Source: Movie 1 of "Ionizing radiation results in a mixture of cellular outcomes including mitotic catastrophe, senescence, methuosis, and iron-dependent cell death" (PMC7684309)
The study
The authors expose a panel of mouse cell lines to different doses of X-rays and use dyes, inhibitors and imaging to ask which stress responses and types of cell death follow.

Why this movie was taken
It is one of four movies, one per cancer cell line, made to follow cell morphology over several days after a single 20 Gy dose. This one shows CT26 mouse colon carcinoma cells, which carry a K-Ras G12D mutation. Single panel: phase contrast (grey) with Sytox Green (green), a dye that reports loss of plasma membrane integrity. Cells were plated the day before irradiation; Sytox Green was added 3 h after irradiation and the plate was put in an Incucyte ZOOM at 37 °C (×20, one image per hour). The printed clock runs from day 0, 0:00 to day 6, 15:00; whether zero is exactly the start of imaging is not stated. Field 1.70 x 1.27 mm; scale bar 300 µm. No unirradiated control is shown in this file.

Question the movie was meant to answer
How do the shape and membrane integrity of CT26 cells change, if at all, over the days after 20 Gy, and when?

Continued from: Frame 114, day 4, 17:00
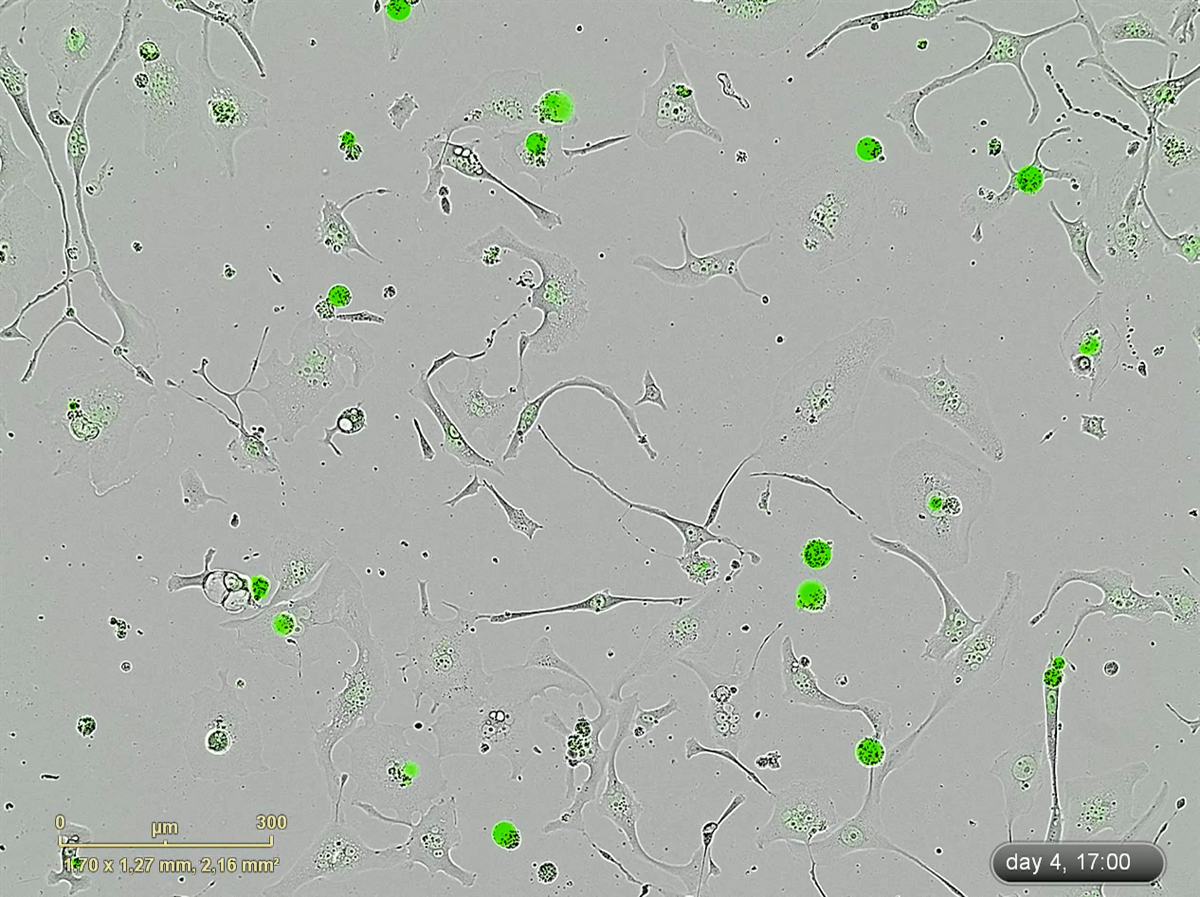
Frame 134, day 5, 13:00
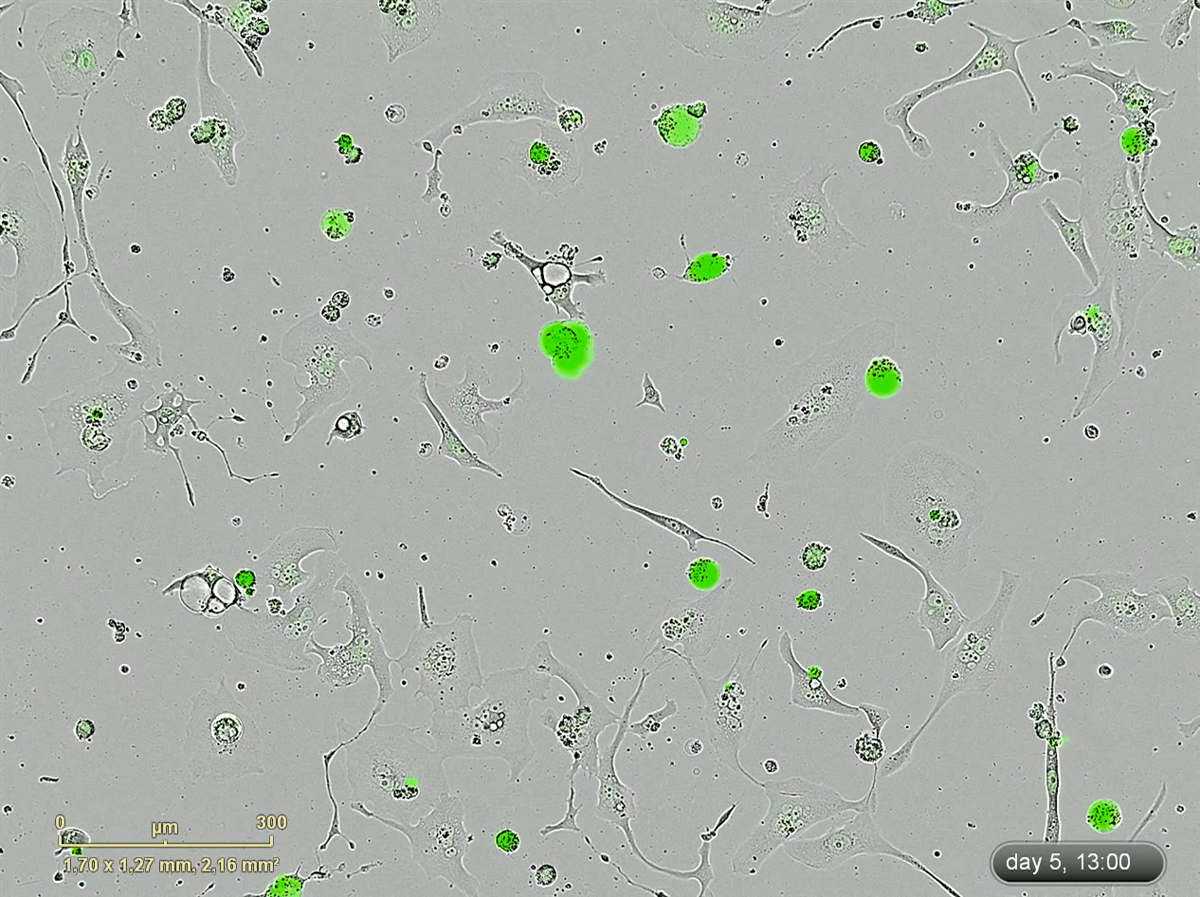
CT26 attrition is now clearest in the centre, where several spread cells die independently and by at least three visible routes. The curved flat cell detaches from its thin processes, contracts by 3:00, is dark and rounded by 4:00, still excludes bright dye at 8:00 and is a swollen, lobed, Sytox-positive corpse at 9:00, repeating apoptosis-like shrinkage then probable secondary necrosis. A polygonal cell to its upper left takes that course faster, from spread at 3:00 through blebbing at 4:00 to positive at 8:00. The branched cell to its right, which had earlier shed its long processes, is still spread at 4:00 yet already ruptured at 5:00, keeping its angular outline; rapid lysis, perhaps primary necrosis, is likely, though a blebbing phase shorter than an hour could be missed. The arched cell below instead collapses into a granular body with only a small Sytox-positive piece beside it.

Older corpses shrink and dim, and the upper-right branched cell stays spread as its bright body becomes a granular cluster, supporting digestion of remains. An upper-central spindle cell now shortens around greatly enlarged vacuoles without bright staining, as the earlier carrier did. Flat, probably arrested cells still dominate the survivors.

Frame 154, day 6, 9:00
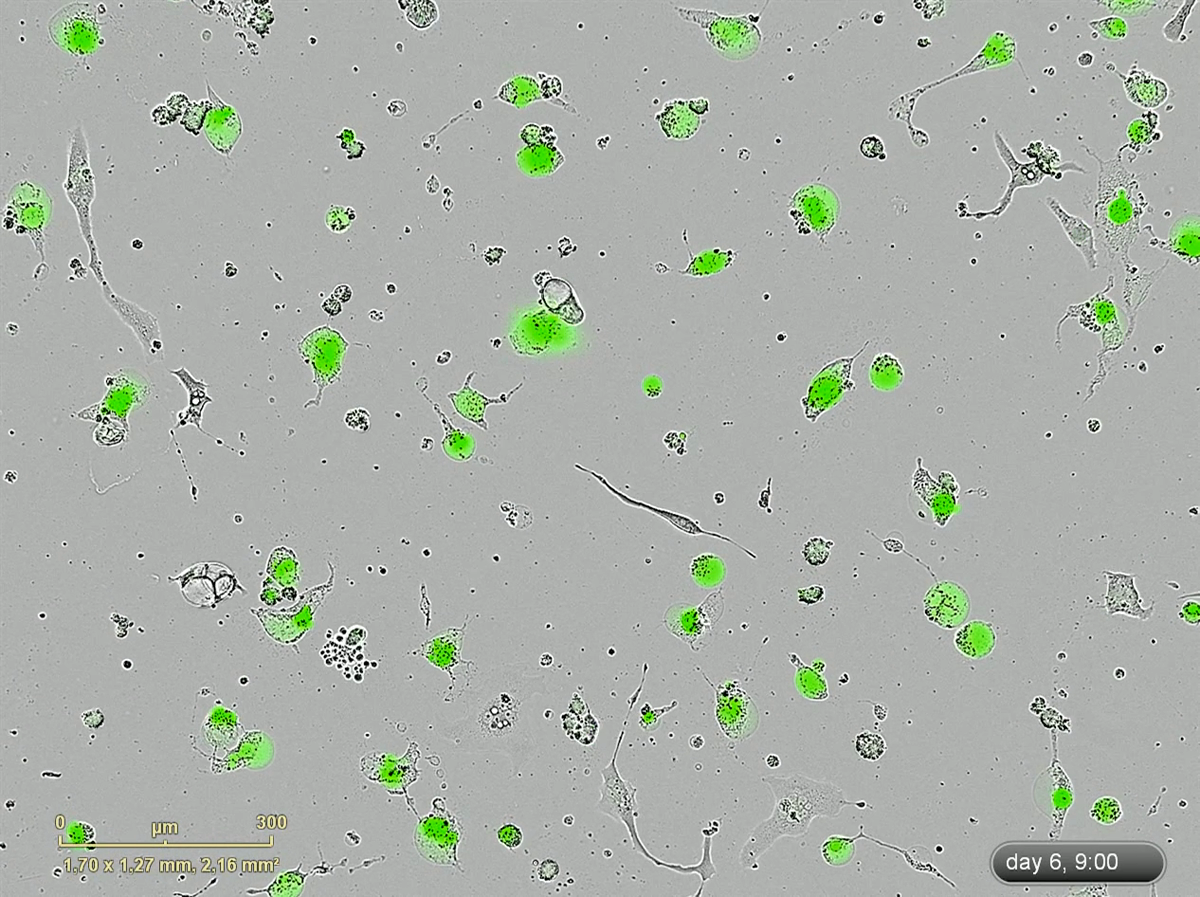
CT26 death now overtakes survival: bright Sytox-positive bodies rise from about fifteen to more than forty, mostly because flat cells fail where they sit. For most of them, the senescence-like state was therefore a delayed route to death rather than stable arrest.

Many now rupture before rounding fully. Near the centre, a large flat cell still spread at 16:00 is shrunken, angular and strongly positive by 20:00, and a branched cell stains by 23:00 with its processes still attached. Bright nuclei inside smooth, swollen outlines suggest ballooning and lytic death, perhaps primary necrosis, though a short apoptotic phase could be missed. Others still contract first: at lower right, a long cell is rounded and dye-excluding by 23:00, then positive by 2:00.

Deaths are scattered over hours, favouring cell-by-cell failure, though medium depletion or dye toxicity could contribute. The central vacuolated cell rounds between 2:00 and 6:00 without bright staining; a few spindle and flat cells persist.

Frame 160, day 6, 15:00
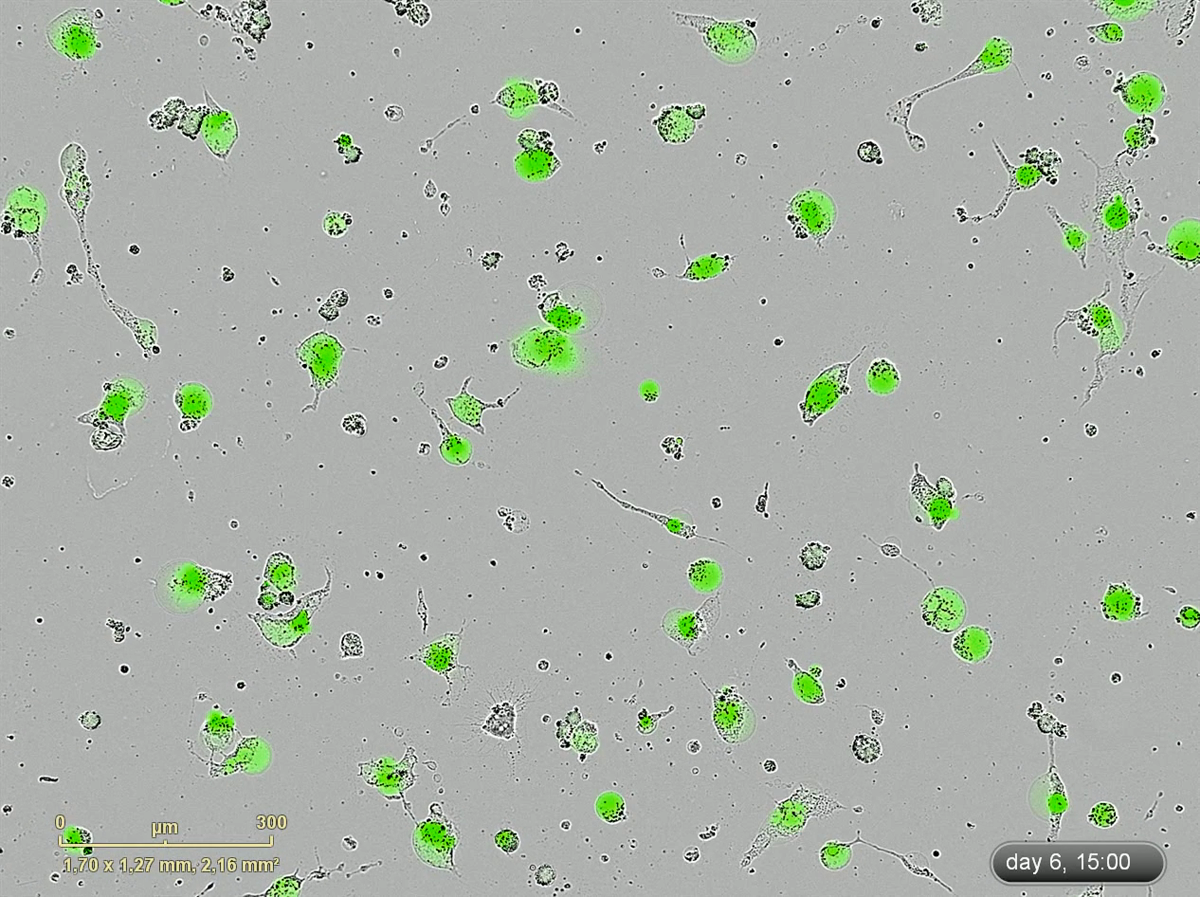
The last CT26 survivors now die, so 20 Gy leaves almost no clearly intact spread cell in this field; the flattened state delayed death for days rather than preventing it. Vacuolated cells were not spared. The rounded central one stains by 10:00, a smaller one at left by 12:00, and the long-lived carrier rounds over several hours, then ruptures between 14:00 and 15:00.

Two tempos persist. A long lower-central cell contracts and blebs by 10:00, rounds by 12:00 and admits Sytox by 13:00, fitting apoptosis then secondary necrosis. The central spindle and a broad flat cell instead stain within one hourly step, processes still extended, favouring direct lysis. The two linked spindles at left turn granular and weakly positive together at 15:00, perhaps because they share cytoplasm.

A blebbing body shrinks without bright staining, and a flat cell retracts onto fine fibres yet still excludes dye, so Sytox again undercounts failing cells. Without a control, exhausted medium or dye toxicity could contribute.

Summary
CT26 cells mostly survive 20 Gy for days before dying. Checkpoint arrest probably blocks productive division while growth, adhesion and cytoskeletal assembly continue. Through day 1, 16:00, sparse cells draw out into spindles often over 200 µm long, with no clear doubling. On day 2 some cells round up and flatten again undivided with patchy or apparently multiple nuclei, which fits mitotic slippage, and by day 3 many are broad sheets in a senescence-like state. Some develop large vacuoles. Others lose thin processes, probably through traction, and the cell body can survive this.

Death is scattered at first: isolated cells bleb and admit Sytox Green from day 0, and this becomes more frequent from about day 2, 22:00. Contraction or blebbing precedes rupture by one to a few hours, fitting apoptosis with secondary necrosis. Neighbours carry corpses and seem to engulf and digest some remains. By day 5, 13:00, flat survivors still dominate. Bright bodies then rise from about fifteen to more than forty by day 6, 9:00, some staining while still spread, which suggests direct lysis. By day 6, 15:00, almost no clearly intact spread cell remains.

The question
The movie answers clearly for sequence and timing: elongation by day 1, 16:00; flattening and enlargement from day 2, obvious at day 3, 21:00; isolated ruptures from day 0, more frequent from late day 2 to day 5; and near-total loss of membrane integrity between day 5, 13:00 and day 6, 15:00. In the MCA205 and 71-7 movies of the same study, bright bodies already number about fifty at the same frame as day 3, 1:00 here, so CT26 cells fail late by comparison.

It answers only partly for cause and mechanism. Without an unirradiated control, radiation cannot be separated from sparse plating, exhausted medium or dye toxicity, especially in the final wave. Sytox Green does not identify the death pathway, hourly images can miss brief blebbing, and fading corpses make momentary counts too low. Faint nuclear signal around day 1, 16:00 is not rupture, because those cells stay spread and mobile.

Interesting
1. A small star-shaped body right of centre, without an evident nucleus, persists from about day 2, 12:00 to day 5, 22:00. At day 6, 1:00 a Sytox-positive sphere about 20 µm wide occupies its place. It could be a cell fragment holding a micronucleus or RNA, or a tiny daughter cell. The persistence is clear; its origin is uncertain. H2B and membrane reporters would trace it.

2. A few cells carry very large vacuoles for days while moving and excluding bright dye. Macropinocytosis, lysosomal swelling or engulfed cells could cause this. I am confident of the vacuoles, not their source. Dextran uptake, LAMP1 labelling and PIKfyve or macropinocytosis inhibitors would separate these.

3. Bright bodies shrink on cells that carry them, suggesting that irradiated tumour cells clear corpses. I am moderately sure; a corpse not yet picked up on day 0 also shrank, so passive loss contributes. Mixing pH-sensitive-dye-labelled corpses with differently labelled cells, with or without phagocytosis inhibitors, would test it. Clearance could limit the release of inflammatory contents.

